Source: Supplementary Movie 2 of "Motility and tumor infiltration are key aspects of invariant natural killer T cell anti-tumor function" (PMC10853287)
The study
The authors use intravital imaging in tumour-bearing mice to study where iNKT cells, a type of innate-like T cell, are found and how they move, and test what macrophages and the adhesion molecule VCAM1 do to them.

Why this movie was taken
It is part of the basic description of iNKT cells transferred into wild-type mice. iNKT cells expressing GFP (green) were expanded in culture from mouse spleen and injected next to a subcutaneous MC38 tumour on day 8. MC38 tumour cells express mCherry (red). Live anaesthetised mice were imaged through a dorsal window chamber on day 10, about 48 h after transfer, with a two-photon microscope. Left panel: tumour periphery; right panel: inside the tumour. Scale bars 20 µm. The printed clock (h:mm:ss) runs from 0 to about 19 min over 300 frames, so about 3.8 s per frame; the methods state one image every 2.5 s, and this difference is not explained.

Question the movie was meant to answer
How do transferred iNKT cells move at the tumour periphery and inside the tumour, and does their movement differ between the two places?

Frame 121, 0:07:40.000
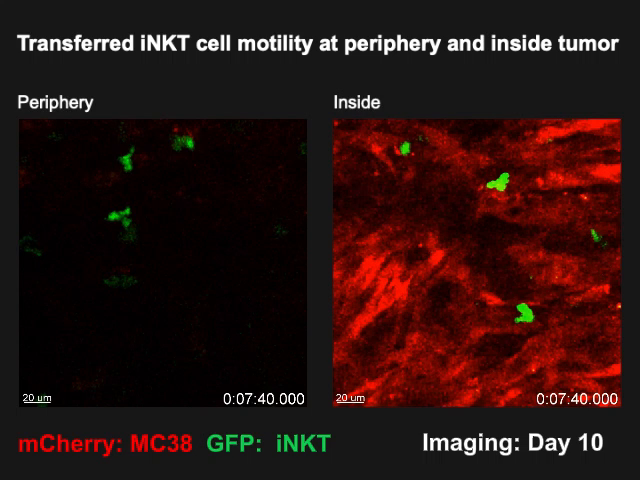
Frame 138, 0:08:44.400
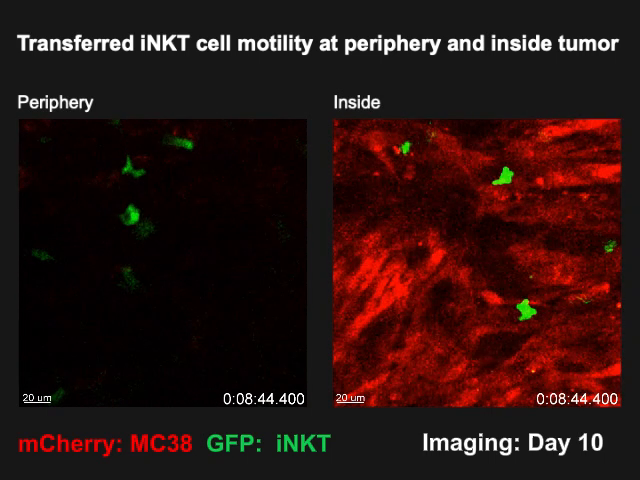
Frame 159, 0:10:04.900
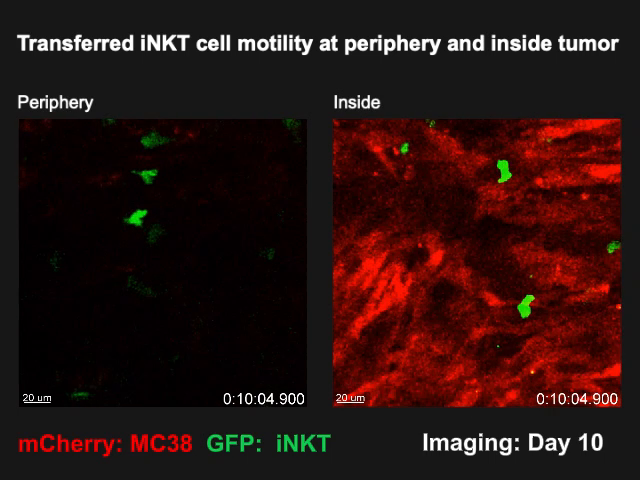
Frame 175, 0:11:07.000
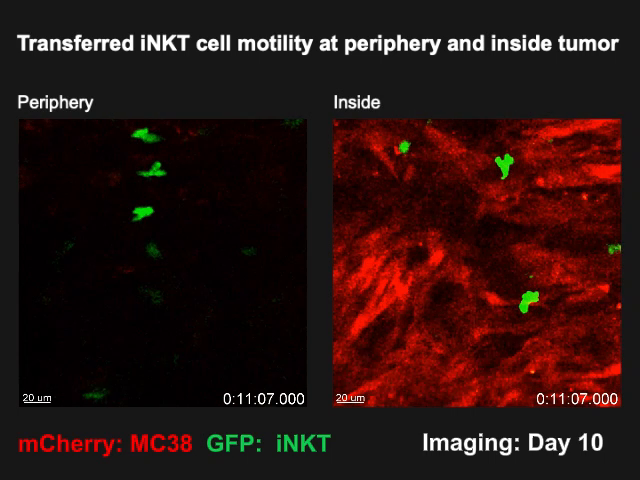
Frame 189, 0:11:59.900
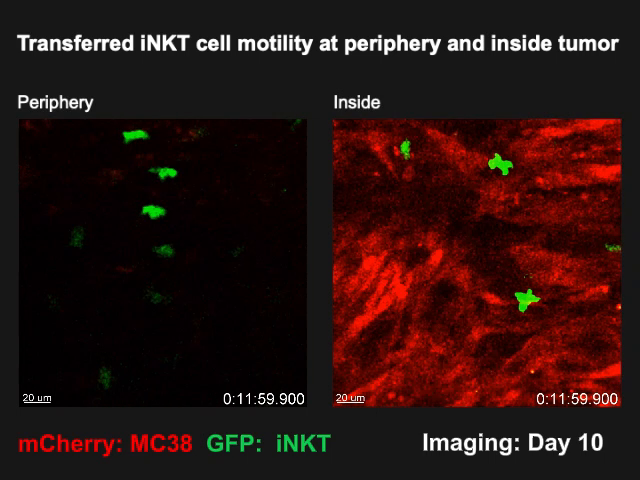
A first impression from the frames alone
An iNKT cell stops travelling and changes its protrusion style where it lies across a tumour-cell process. In the frames, this cell creeps along its axis as a bar or T-shape with one or two long arms until about 7-8 min. It then turns and comes to lie across the thin tail of a bright mCherry+ process (about 10:00). After that it becomes star-shaped, then a rosette of short blunt lobes, with almost no travel after about 14 min. The change from few long arms to many short lobes is gradual and is not reversed by the end. T cells are known to stop and spread at antigen contacts, but those contacts usually give a stable flattened face rather than restless lobes all round. I infer that the cell may have lost stable polarity on contact (adhesion, partial activation or a trap) while its protrusion machinery stayed active. Flattening in the imaging plane is another explanation.

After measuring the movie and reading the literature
One iNKT cell slows beside a tumour-cell strand
One immune cell inside a tumour moved onto a thin tumour-cell strand, kept moving for some minutes, then slowed and changed its shape less; whether the strand caused this cannot be told from the movie.

What cannot be tested comes first: the movie has no depth, calcium or actin data, so contact and cause stay open. The observation concerns 1 of 2 large interior cells followed throughout.

The first reader saw this iNKT cell meet a thin tumour-cell process, stop travelling, and change from long arms to many restless lobes. The slowing is there. Speed falls from about 4 um/min in frames 76-120, through 2-3, to 0.9-1.7 after frame 211, at all three thresholds. It is less clean than it looks: the cell was also at about 2 um/min in frames 46-75, before any overlap. The field barely drifts.

The shape claim fails in part. Lobe number rises only in frames 181-200. Outline change, with position removed, falls from 0.17-0.30 to 0.11-0.13, so the lobes are calmer, not more restless; the moving neighbour stays at 0.15-0.34. The outline is wider and smoother late, but this cell was as round earlier, and the moving neighbour reaches similar area and solidity. The cell also brightens into saturation, so focus may contribute.

The process may matter. The cell travels for 5-6 minutes after first overlap, which argues against an instant stop. Yet overlap keeps growing and is largest while the cell is slow, about a fifth of its area. That fits delayed adhesion or trapping and lowers my confidence in an unrelated pause.

Elsewhere, 4 of 81 tracks, in 3 of 5 other movies, fall from travel to a slow period, and 3 of those 4 also change outline less. One, at a tumour periphery, later moves on. One in a Vcam1-knockdown tumour stops with no bright process there, but it had merged with another cell; the other stops were not checked for contact. Against a general rule, slow cells are more compact in only 4 of 8 panels, change outline less in 6 of 8, and the upper cell here once slowed without any fall in outline change. The pooled contrast is dominated by one B16F10 movie.

The source paper plots reduced interior motility and ties it to tumour VCAM1; I found no shape analysis in what I read. The nearest paper opened describes slow, compact CD8 T cells in melanoma, some stationary beside tumour cells, and T cells in gel also run and stop.

I favour an ordinary pause (0.58), with adhesion to the strand (0.22) and focus or flattening (0.15) open. What is left as new is one cell's time course.

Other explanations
(a) Adhesion to, or trapping on, the tumour-cell strand (for example VCAM1-CD49d), about 0.22, raised on recheck. FOR: overlap peaks as the cell slows and persists to the end; MC38 cells express VCAM1 and knockdown raises iNKT speed and displacement in the source paper. AGAINST: 5-6 min of travel at 2-3 um/min after first overlap; one stopped cell in an shVcam1 tumour with no bright strand there, though knockdown may be incomplete. UNTESTED: true contact in depth; blockade on this cell.
(b) Flattening or moving into the imaging plane, about 0.15 as the main cause, probably a contributor. FOR: green rises and saturates, area rises about 35%; 2.5 s intervals suggest a thin or single-plane time-lapse (inference from Methods). AGAINST: area growth and slowing continue after brightness is flat; but saturation hides later changes.
(c) Polarity lost with protrusions still fully active, or partial antigen activation, about 0.05. AGAINST: outline change falls by about 44% and lobe count does not rise for good. UNTESTED: calcium, CD1d, actin.

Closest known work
Nearest: PMC7387409 (opened by passage), intravital OT-I CD8 T cells in melanoma. Core cells are slower (1.36 against 4.27 um/min) and more compact (elongation 1.31 against 1.60), with filopodia forming and contracting, and some in close contact with tumour cells are stationary. Same: slow, compact cells inside a tumour, some beside tumour cells. Differs: CD8 cells with known antigen, population averages. Left as new: only that one iNKT cell is followed through the change, after overlapping a strand.
PMC9090490 (opened by passage): T cells in 3D collagen run and stop, stop-mode cells less long and thin, with static shape or minor reaching. Differs: in vitro, no tumour.
PMC10853287 (source, opened): interior iNKT motility reduced, partly through tumour VCAM1; no shape analysis found.
PMC7028084 (abstract only): Arp2/3 loss and T-cell blebbing; a lead only.

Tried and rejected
Drift and repeated or spliced frames: not the cause. Thresholds 60, 90, 150 for the lower cell: same slowing and fall in outline change; the upper cell was fully printed only at 60 and 90 because the output was cut. Lobe counting: no lasting rise; coarse at 0.7 um per pixel on a saturated display. Aspect ratio, solidity and area as markers of arrest: rejected as specific, since this cell earlier and the moving upper cell reach similar values. Slow means compact, across panels: holds in 4 of 8 only. My earlier figure of over 90% of the cell beyond the strand: withdrawn, because it counted the strand rows. First loading script failed on a missing module. Searches in checks gave few relevant hits; a check none.

